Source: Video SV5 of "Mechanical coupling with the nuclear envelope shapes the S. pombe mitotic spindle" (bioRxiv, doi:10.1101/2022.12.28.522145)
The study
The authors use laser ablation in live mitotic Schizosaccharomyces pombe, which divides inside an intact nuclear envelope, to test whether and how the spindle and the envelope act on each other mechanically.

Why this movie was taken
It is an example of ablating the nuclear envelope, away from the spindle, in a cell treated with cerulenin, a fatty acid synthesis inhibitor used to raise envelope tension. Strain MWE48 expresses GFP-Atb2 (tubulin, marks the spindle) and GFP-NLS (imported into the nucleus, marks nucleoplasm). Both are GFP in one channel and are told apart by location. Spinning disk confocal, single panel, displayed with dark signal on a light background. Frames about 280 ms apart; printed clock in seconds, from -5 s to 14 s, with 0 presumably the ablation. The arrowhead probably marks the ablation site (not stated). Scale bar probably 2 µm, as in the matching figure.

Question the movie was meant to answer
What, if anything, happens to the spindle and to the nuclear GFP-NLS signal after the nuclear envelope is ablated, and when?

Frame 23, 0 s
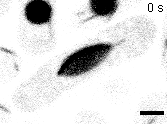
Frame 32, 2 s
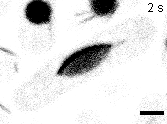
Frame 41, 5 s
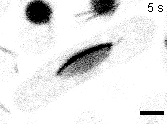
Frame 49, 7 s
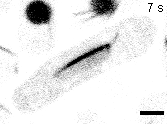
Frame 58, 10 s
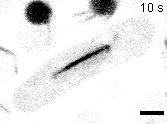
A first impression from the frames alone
Unbending takes about 1 to 3 s and runs alongside nuclear emptying, so slackening of the envelope may set its pace. Seen: bow depth falls over several successive frames together with nuclear GFP-NLS, with a small slow remainder to about 8 s. Inference: a short, stiff bundle suddenly freed in cytoplasm would probably recoil in well under a second, so the load may decay gradually as nucleoplasm flows out and tension falls. The bow could then be a live gauge of nuclear pressure. This differs from a simple elastic recoil against drag.

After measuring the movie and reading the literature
Bent spindle straightens as cut nucleus empties
In the one cell filmed, the bent spindle stays bent for about 4.6 seconds after its nuclear envelope is cut, then straightens over roughly 1 to 2 seconds while the nucleus loses its fluorescent protein, a pairing the source paper already plots for 23 cells and explains by the envelope tearing open and losing tension.

What could not be tested comes first. Envelope tension, hole size and nuclear volume are not imaged; this is one cell; none of the other four movies cuts the envelope. Cause and pace-setting are therefore inferred.

What is seen: fatty acid synthesis is blocked and the spindle is bowed inside its nucleus. For about 4.6 s after imaging resumes, curvature stays near 0.2 per um and the cytoplasm does not brighten. From frame 40 the bow flattens, nuclear GFP-NLS falls and cytoplasmic GFP rises, first on the left of the cell. Onsets agree to about one 0.28 s frame. Time constants are 1.2-1.8 s for curvature and 1.4-1.8 s for GFP, depending on method. The observation stands: simulated fading does not mimic straightening, the neighbour is steady, and chord growth matches unbending at constant length.

The reader's interpretation is partly supported. A gradually falling load is reasonable: simple drag at 1 Pa s would let the bundle recoil in a fraction of a second. But at 10 Pa s it would take 0.6-3 s, so delayed recoil after a sudden release is not excluded. The cut spindle in SV4 has both halves straight in its first frame, but at 3.5 s sampling this does not decide the matter.

Emptying as the driver, with the bow as a pressure gauge, is weaker. The bow does not trail GFP loss; by one measure GFP trails the bow by about 0.3 s, by the other neither trails. Bulk outflow need not lower concentration. In the paper's example cell straightening takes twice as long as leakage, and mean times are 12 and 7 s, with overlapping errors. Most cells in Fig. 3D start both events together, but a few do not, and one or two of 23 appear to straighten first. A widening tear as common cause fits better, at about 60%.

The paper already contains this. Fig. 3A is this cell; Fig. 3B-D plots the curves and onsets, N=23; Fig. 4B and the text say the hole expands, tension plummets and the spindle straightens, and leave the rupture timescale open. What remains is narrow: whether the spindle follows tension in near balance or recoils late. A membrane marker, faster imaging and per-cell comparison of rates would decide. The finding is real but is the source's own result, so interest is low.

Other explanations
1. Sudden release, then viscoelastic recoil of spindle, chromatin and envelope. For: near-exponential decay with a small tail; the paper's phrase 'viscoelastic-like response'; compatible at about 5-10 Pa s and with SV4. Against: needs high effective viscosity; 12 s mean elsewhere. Not excluded; about 25%.
2. Nuclear emptying or pressure loss drives unbending (first reader's 'live gauge'). For: near-linear bow-against-GFP plot in 1 cell. Against: no lag of bow behind GFP, and with one measure GFP trails bow by about 0.3 s; outflow alone would not lower GFP concentration (inference); in the paper's Fig. 3B cell straightening takes twice as long as leakage (0.086 against 0.043 min), with means of 12 +/- 2 s against 7 +/- 3 s, though these errors overlap. By eye in Fig. 3D most onsets lie near the 1:1 line, but about 1 of 23 cells starts straightening about 11 s before leakage, another about 3 s before, and 2-3 about 4-12 s after. The early ones meet the reader's own refuting condition unless the fits failed. About 10%.
3. Laser damage to the spindle. Against: delay, continuous bundle, arc length kept. Under 3%.
4. Imaging artefact. Against: simulation, neighbour and cytoplasm controls. Under 2%.

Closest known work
Nearest: the source preprint 10.1101/2022.12.28.522145 (opened). Same cell, same two curves, same link to falling tension. It differs from the first reader in making hole growth, not emptying, the common cause. What is left as new is only my lag measurement in one cell.
PMC12871194 (opened by keyword): later fission yeast preprint on envelope force with cerulenin, spindle ablation and optical trap; no envelope-cut relaxation in the passages read.
PMC4813296 (opened by keyword): inhibiting fatty acid synthase with Cutin-1 makes anaphase spindles curve and buckle; same bending cause, no cut or release.
PMC1993828 (title and opening only): vesicle-like mechanics of the fission yeast nucleus.

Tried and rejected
Fading nucleoplasm mimicking straightening: rejected by simulation. Drift: at most 0.4 px; a small appearance change at frames 31-34 precedes the event. Bleaching: cannot make the step at frame 40 or the cytoplasmic rise. Spindle elongation: chord about 66.5 to 69.5 px against a predicted arc of about 70 px, so not detected. A bow trailing GFP loss: not seen. SV4 and the spread of times as proof against drag: withdrawn as too weak. Nuclear volume: lower edge too poorly defined without a membrane marker.

